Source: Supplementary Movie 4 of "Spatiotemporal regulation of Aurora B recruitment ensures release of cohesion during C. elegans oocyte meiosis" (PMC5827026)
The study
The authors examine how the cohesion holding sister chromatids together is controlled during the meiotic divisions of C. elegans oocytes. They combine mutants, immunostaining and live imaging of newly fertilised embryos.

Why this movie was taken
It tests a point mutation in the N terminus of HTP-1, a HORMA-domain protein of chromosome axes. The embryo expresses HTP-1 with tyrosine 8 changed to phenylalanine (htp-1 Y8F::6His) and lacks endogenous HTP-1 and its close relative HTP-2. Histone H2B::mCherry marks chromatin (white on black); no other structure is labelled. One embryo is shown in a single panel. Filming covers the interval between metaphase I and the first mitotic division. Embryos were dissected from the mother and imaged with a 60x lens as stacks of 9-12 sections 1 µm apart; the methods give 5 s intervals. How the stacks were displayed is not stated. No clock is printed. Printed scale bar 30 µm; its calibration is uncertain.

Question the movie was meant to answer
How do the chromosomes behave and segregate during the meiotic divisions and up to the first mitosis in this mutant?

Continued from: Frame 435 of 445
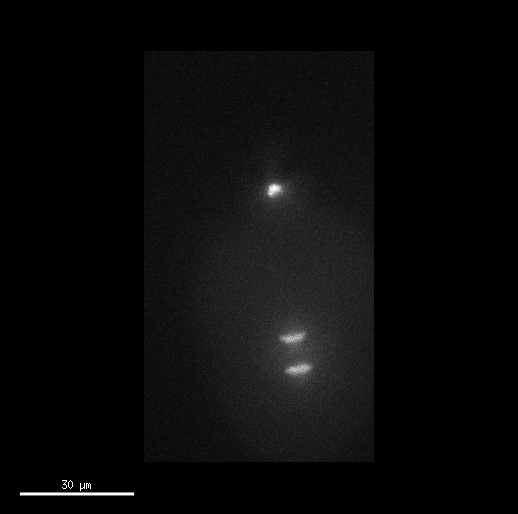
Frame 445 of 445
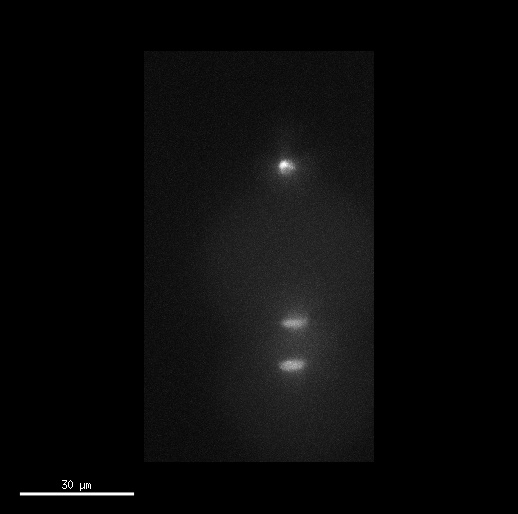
The zygote is carrying its separated sister chromatids through later anaphase, still without a visible bridge or laggard, and has begun cytokinesis. The cytoplasm, outlined by faint H2B, was smooth-sided at the start of this 50 s interval (at the stated 5 s interval); an indentation appeared about 15 s later and deepened to the end on the visible flank, level with the gap between the sets. This fits a cleavage furrow positioned by the anaphase spindle. The other flank lies outside the field, and completion is not seen.

The two sets parted from about 8 to 11 µm by the bar at a fairly steady rate, so spindle elongation has not clearly ended.

The spindle also rocks: the posterior set swung sideways roughly 3-4 µm in the first 10 s, more than its anterior partner, then swung back. Wild-type anaphase spindles rock similarly as dynein at the cortex pulls their asters, more strongly at the posterior pole. The first polar body's chromatin moved about 6 µm anteriorly and the anterior set about 4 µm, suggesting drift, rolling or a change in cell shape, so each set's own travel is uncertain.

To the end no second polar body appears. Overall, Y8F permits homologue separation, probably releases sisters too early, appears to block anaphase II, and spares mitotic segregation.

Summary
Stepwise loss of cohesion normally separates homologues in meiosis I and sisters in meiosis II. Times assume 5 s per frame. With HTP-1 Y8F as the only HTP-1/2 protein, the oocyte began with six compact bodies, probably bivalents. It pulled their homologues into two clean sets by 4.7 min, and the outer set became the presumed first polar body. By 8.8 min the retained set had scattered into at least eight bodies, suggesting early sister separation, probably because long-arm cohesion lost its protection. These bodies regathered, and by about 13.5 min formed one compact mass that never visibly divided. From about 15 min the sperm chromatin decondensed, marking meiotic exit, and the maternal mass became a single pronucleus by about 18 min. The cortex then contracted into a temporary pseudocleavage furrow, visible from about 22 min and gone by 27 min. The pronuclei approached from about 24 min and met, or nearly so, by 29.7 min, consistent with working sperm-derived asters. The zygote formed a tight metaphase plate by 34.3 min, and its sisters were parting cleanly from about 35.5 min. A cleavage furrow was ingressing when the movie ended at 37 min.

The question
The movie answers this partly. Homologues separate in an orderly anaphase I, without visible bridges or laggards (frames 57-79). Sisters probably lose cohesion early: frame 106 shows at least eight bodies, some small and well separated, where the paper's wild-type movie shows six two-lobed dyads at this stage. Separated lobes of intact dyads could still inflate that count. Anaphase II appears to fail. The maternal mass stays single (frames 179-217) and no second polar body appears through frame 445, even after the embryo rolls (217-282), whereas the wild-type oocyte visibly splits into two sets. A shallow stack could still miss a deep set. Pseudocleavage, pronuclear migration, mitosis and the start of cytokinesis look normal (263-445), so the defect seems confined to meiosis. Each genotype is one embryo, and cohesin, Aurora B, membranes and spindle are unlabelled, so the mechanism remains inferred. The embryo is implausibly long by the printed bar, so sizes are probably overestimates.

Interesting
1. The oocyte seems to leave meiosis without dividing its chromosomes. The maternal mass compacted and shifted near 13 min, about as long after anaphase I onset as the wild-type oocyte takes to split in anaphase II, if the frame intervals match. Decondensation soon followed. The cell-cycle clock may run regardless of failed segregation. Moderately sure; test with tubulin and cyclin B reporters beside wild type.

2. The paternal pronucleus looks larger and dimmer than the maternal one (frames 282 and 333), although the maternal one may carry twice the usual chromosomes. Size may depend more on import or surrounding microtubules than on DNA content. Low confidence, since defocus could enlarge it; test with an envelope marker, deeper stacks and chromosome counts. Counting would also show whether the zygote is triploid.

3. The first polar body's chromatin stays condensed and alternates between rounded, cleft and two-lobed shapes while the pronuclei decondense. It may contain loosened sisters or lack the factors for decondensation. The persistent condensation is fairly certain, but the shape changes may be rolling; test with membrane and envelope markers and chromosome-specific FISH.

